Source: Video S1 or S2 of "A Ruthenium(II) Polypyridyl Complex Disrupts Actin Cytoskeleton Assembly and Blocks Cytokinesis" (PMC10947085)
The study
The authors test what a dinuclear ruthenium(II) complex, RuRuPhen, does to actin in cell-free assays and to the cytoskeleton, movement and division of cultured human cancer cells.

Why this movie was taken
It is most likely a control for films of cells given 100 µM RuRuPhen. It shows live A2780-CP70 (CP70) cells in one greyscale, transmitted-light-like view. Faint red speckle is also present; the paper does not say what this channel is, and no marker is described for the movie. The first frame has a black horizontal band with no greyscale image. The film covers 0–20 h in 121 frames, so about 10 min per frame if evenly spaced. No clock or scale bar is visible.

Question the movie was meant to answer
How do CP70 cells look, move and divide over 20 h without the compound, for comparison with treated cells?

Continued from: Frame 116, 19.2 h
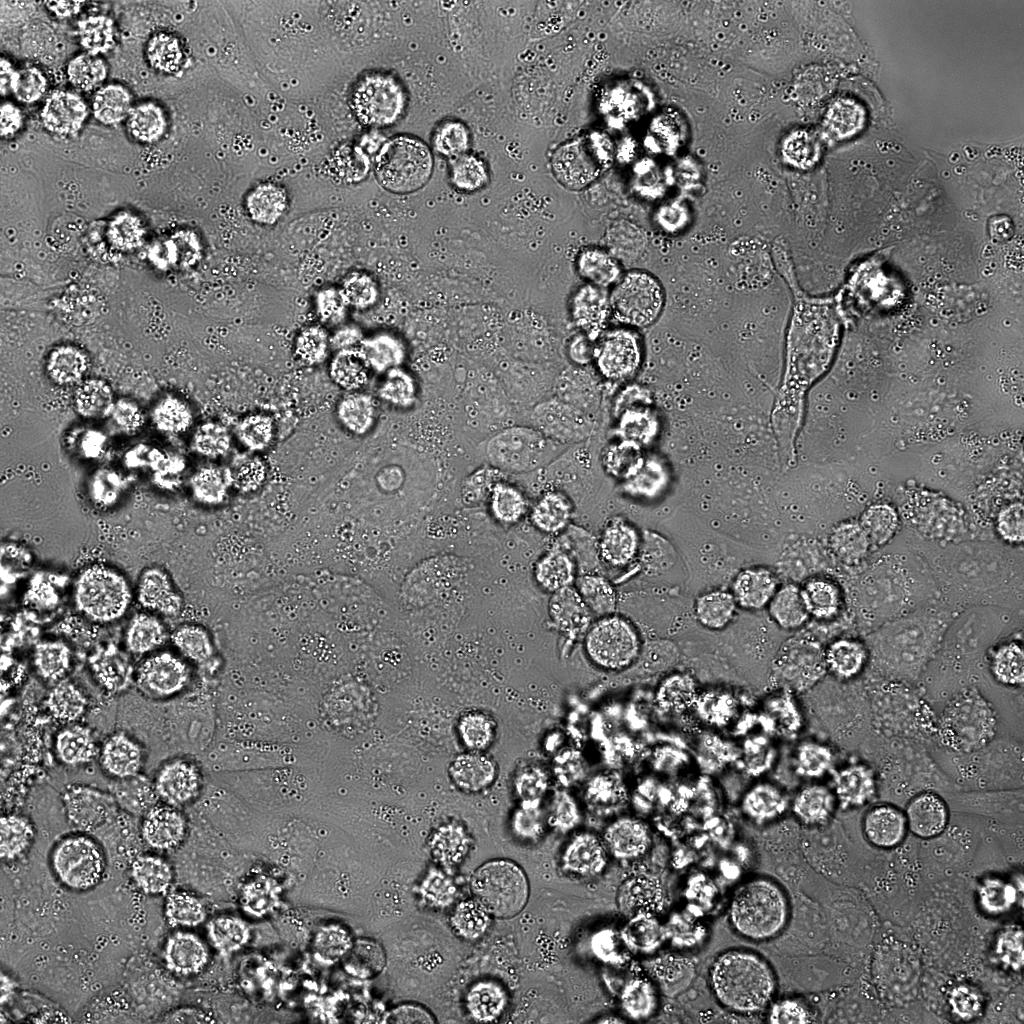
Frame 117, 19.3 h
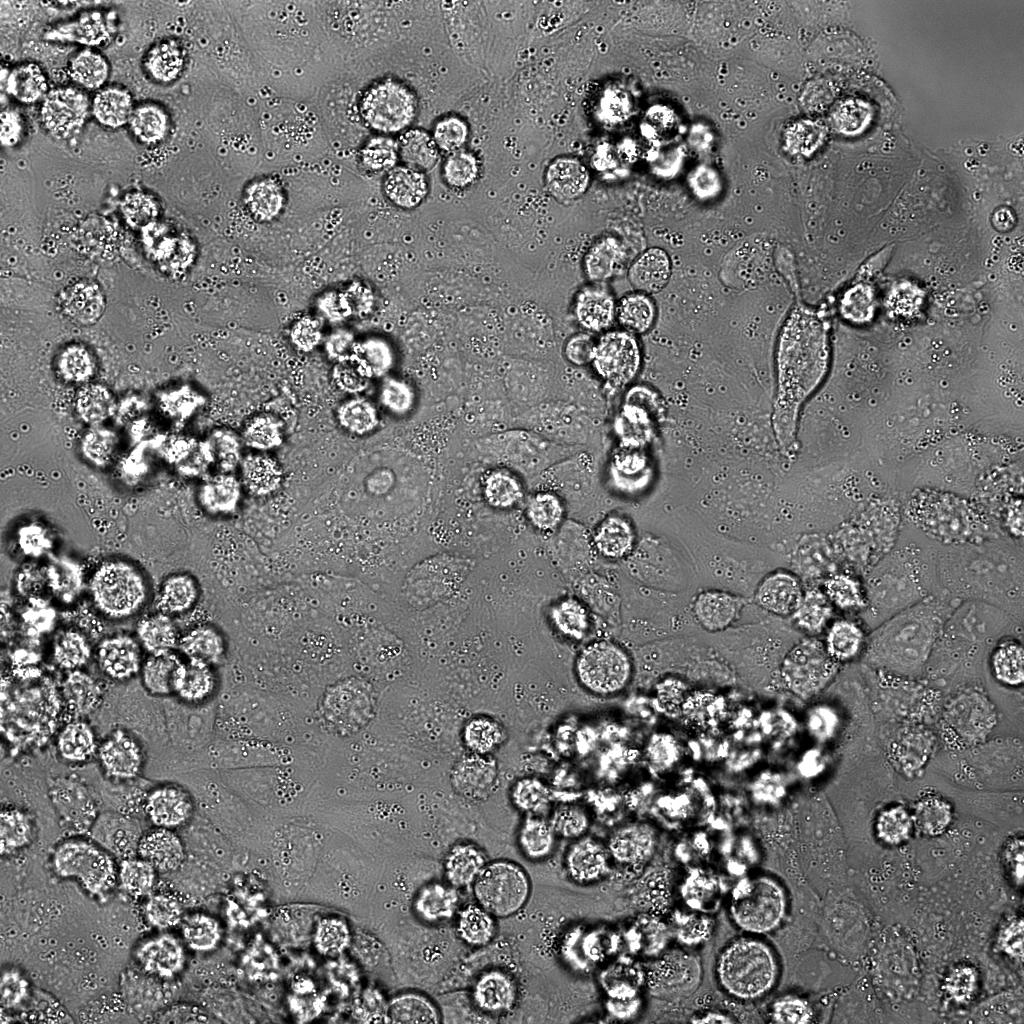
Mitosis continues in attached and clustered cells alike. Near the upper centre, a large smooth sphere has become two smaller, touching daughters, while the adjacent older daughter that never respread stays round. The large sphere in the chain across the central gap has also divided. At the lower left, a sphere has become kidney-shaped, probably because its actomyosin ring is furrowing from one side first, although uneven blebbing is possible. A sphere below the lower mass now shows a band suggesting a metaphase plate, and a flat granular cell near the upper left is rounding.

The newborn pair right of the lower mass turns from smooth to knobbly, as expected when cortical tension falls after division. An older pair above them flattens, so readhesion still works.

The bright bodies beside the tapered cell separate into two round bodies instead of being drawn in, weakening my suggestion of contractile pulling and favouring loose attachment.

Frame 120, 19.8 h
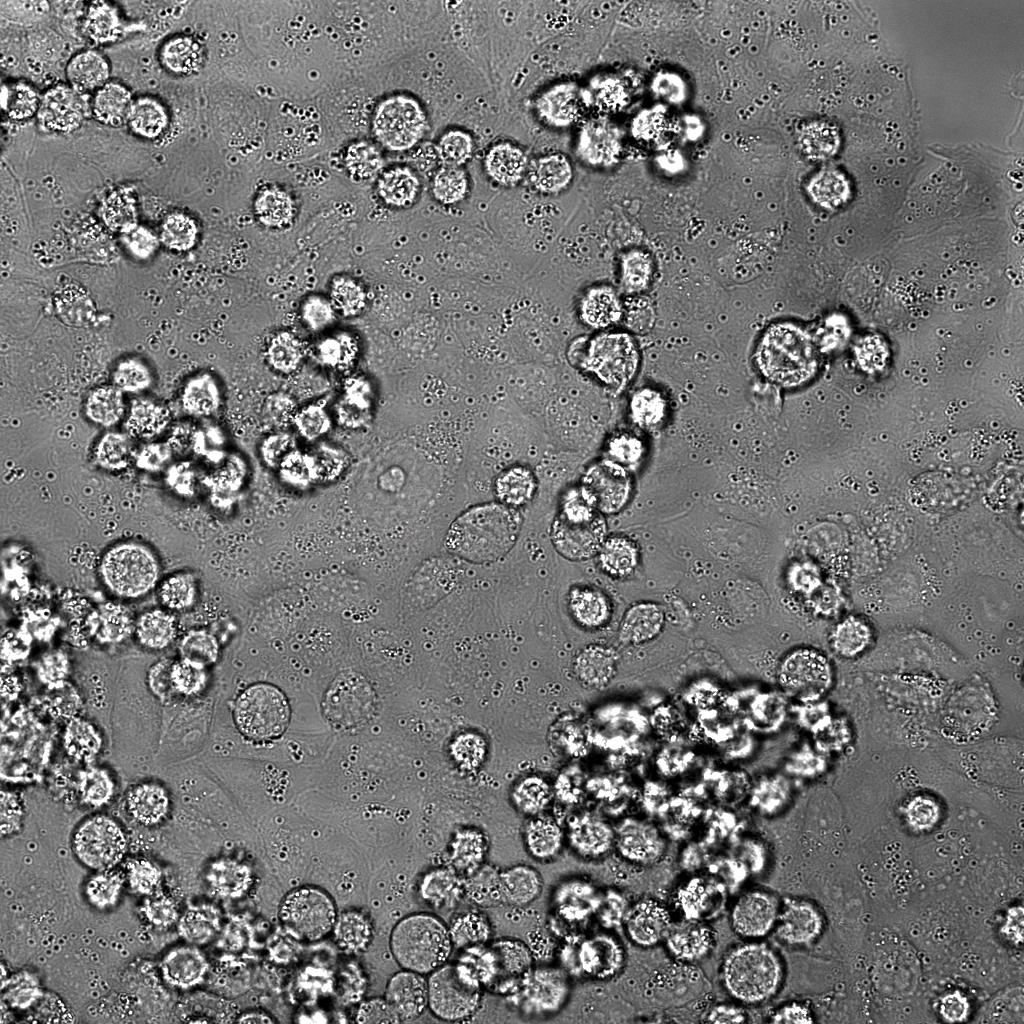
Mitosis has now drawn in the long-tapered cell by the right gap, which withdraws its arms, thickens by 19.5 h and is a large sphere by 19.7 h. Its adhesions have presumably been released while its cortex stiffened, leaving short retraction fibres at the former lower end. Pale bands inside, branched by 19.8 h, may be chromosomes on a multipolar spindle, but division is not yet visible. The two round bodies travel with it, so they stick to its surface more firmly than I suggested.

Around the lower mass, one sphere divides by 19.5 h and its daughters start flattening; another elongates at 19.7 h and is a pair by 19.8 h. The sphere with the suggested metaphase plate remains whole. Several flat cells round up, including one left of centre within a single frame. The sphere by the lower-left chain, round for more than seven hours, is smooth again and uncleaved, which favours mitotic delay over lasting blebbing. The upper-centre daughter also stays round, with free space beside it. Meanwhile, round cells break from the left cluster and join its neighbour, again showing weak attachment.

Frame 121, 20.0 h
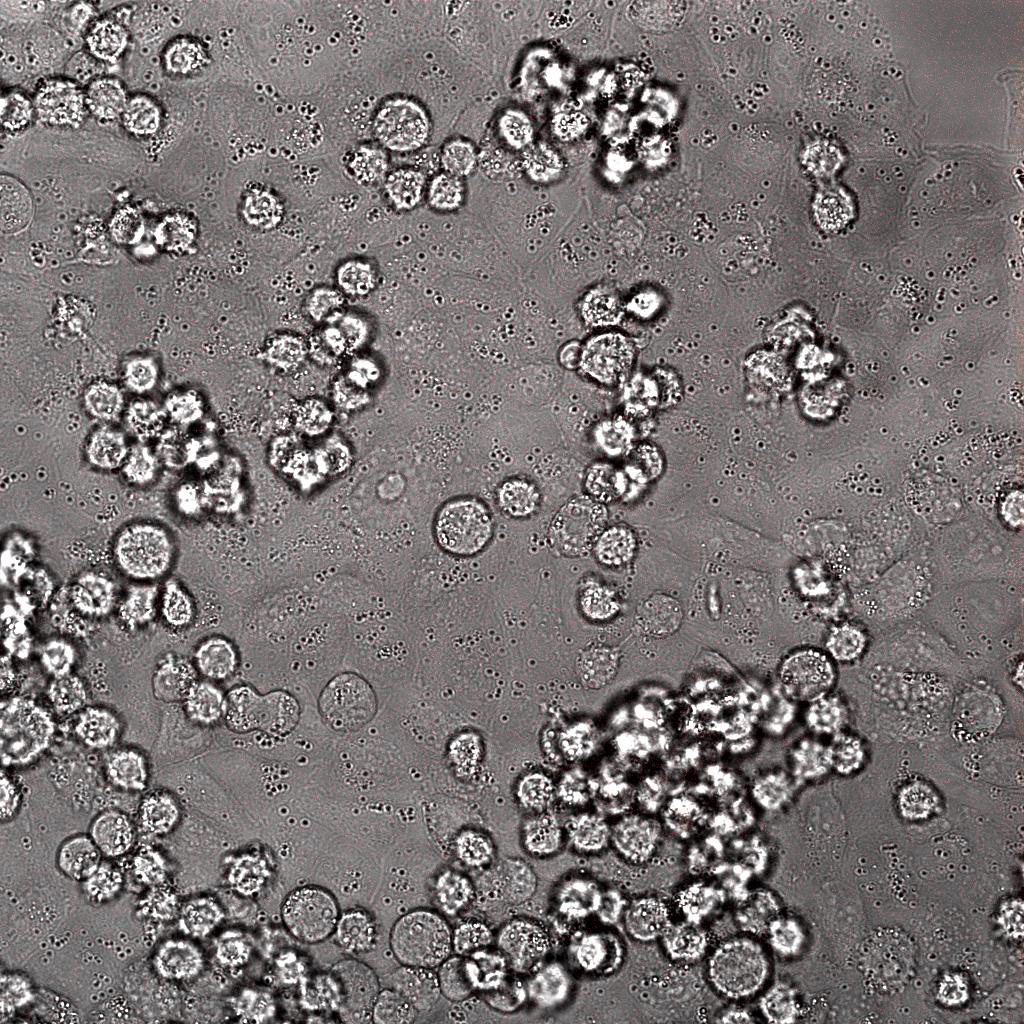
The culture ends still dividing, with cytokinesis caught in progress: a sphere left of the central gap is now a dumbbell, pinched at mid-cell to a broad neck where its actomyosin ring is presumably still closing. Its neighbour sharpens into a smooth sphere, and the oval cell by the central gap rounds fully, as expected of cortical stiffening on mitotic entry. At the lower left, a large sphere has become two touching daughters.

The formerly tapered cell loses its single large outline and is replaced by knobbly, partly spread bodies. This fits its bands being chromosomes at division, but the two attached round bodies obscure the count, so a multipolar split stays unproven. The sphere by the lower-left chain finishes uncleaved after about 7.7 h, keeping mitotic delay its likeliest reading, and the upper-centre daughter ends still round 3.7 h after its birth. Loosely attached cells regroup again.

If untreated, these cells provide a baseline of frequent rounding, cleavage and often prompt respreading, with lamellae closing nearly all the bare substrate, alongside accumulating round cells and a few failed or delayed divisions.

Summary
CP70 cells adhere through actin-driven lamellae, round up for mitosis as adhesions release and the cortex presumably stiffens, cleave, and respread. At 0 h most cells are flat and joined in islands. Divisions run from 0.2 h to the end. In about fifteen followed frame by frame, the change from last flat shape to two daughters took 20–60 minutes, mostly 30–40. That is normal for human cells: RPE1 cells take about 30 minutes from rounding to division [PMC4946878]. The 10-minute interval is therefore plausible.

Readhesion varies: some daughters flatten within an hour, while others stay round for hours. The left-hand group is built mainly by division from 5.7 to 6.5 h, and round cells then form clusters that join, break and drift, suggesting weak attachment. Refractile round cells and clumps rise from about 9% to 33% of the field. Meanwhile spread cells fill the substrate: clear bare area falls from about 18% to 1.5%, and the central gap narrows from about 7 h and is nearly closed by 12 h. A few cells behave abnormally: a giant cell fails to divide, one sphere stays uncleaved for hours, and others probably die.

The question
The movie answers this largely. Cells look flat, granular and lamellar between divisions, and smooth and spherical in mitosis. Division is well shown: rounding to respreading at 4.0–5.2 h, a probable metaphase plate followed by daughters at 16.7–17.0 h, and a cleaving dumbbell at 20.0 h. Collective spreading is shown by gap closure (0.3, 7.8 and 12 h) and by the advancing upper-right margin. One cell reshapes its arms (17.7–19.3 h), and round cells mostly seem to drift. No scale bar or actin marker allows absolute speeds or cytoskeletal changes to be read.

The untreated condition is well supported though unlabelled. Another film of the study without needle-like particles also ends with nearly all its substrate covered. Two films with such particles and a luminescent signal in some cells, presumably treated, still have roughly 13% and 22% bare after an early decline. Fields differ in density, so this is only a rough comparison.

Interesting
1. Round cells accumulate despite frequent successful respreading. Crowding, tilted divisions that stack daughters, weak adhesion or imaging stress could explain this. In the sparser film that looks untreated, the refractile area rises only from about 7% to 17%, which favours crowding. In MCF10A cells, oncogenic Ras tilts spindles and makes sisters respread unequally [PMC7614879], resembling the stacked pair at 16.3 h, where one daughter flattens and the other stays round to 20 h. I am confident of the accumulation, not its cause. Phospho-histone H3 staining, viability dye, spindle imaging in depth and a range of seeding densities would separate these.

2. A giant, apparently binucleate cell rounds at 8.3 h, with about four times the volume of an ordinary mitotic sphere. It breaks into lobes at 9.7 h, seems to draw back into one sphere by 10.5 h, and remains round until it turns lobed by 13.7 h. This could be multipolar cleavage that regressed in a polyploid cell, or violent blebbing before death. Another sphere of ordinary size stays uncleaved from 12.3 to 20.0 h, probably in spindle-checkpoint delay. I am confident of both time courses, less of their causes. Live DNA and tubulin labels with centrosome staining would test them.

3. One very large, flat cell with a prominent oval body, perhaps a nucleolus or vacuole, can be followed near the central gap from about 3 to 20 h without rounding or dividing, while its neighbours divide. It may be a non-dividing polyploid or senescent cell. I am confident that it is one cell, but not of its state; DNA-content measurement, nucleolar staining and senescence-associated β-galactosidase would test this.

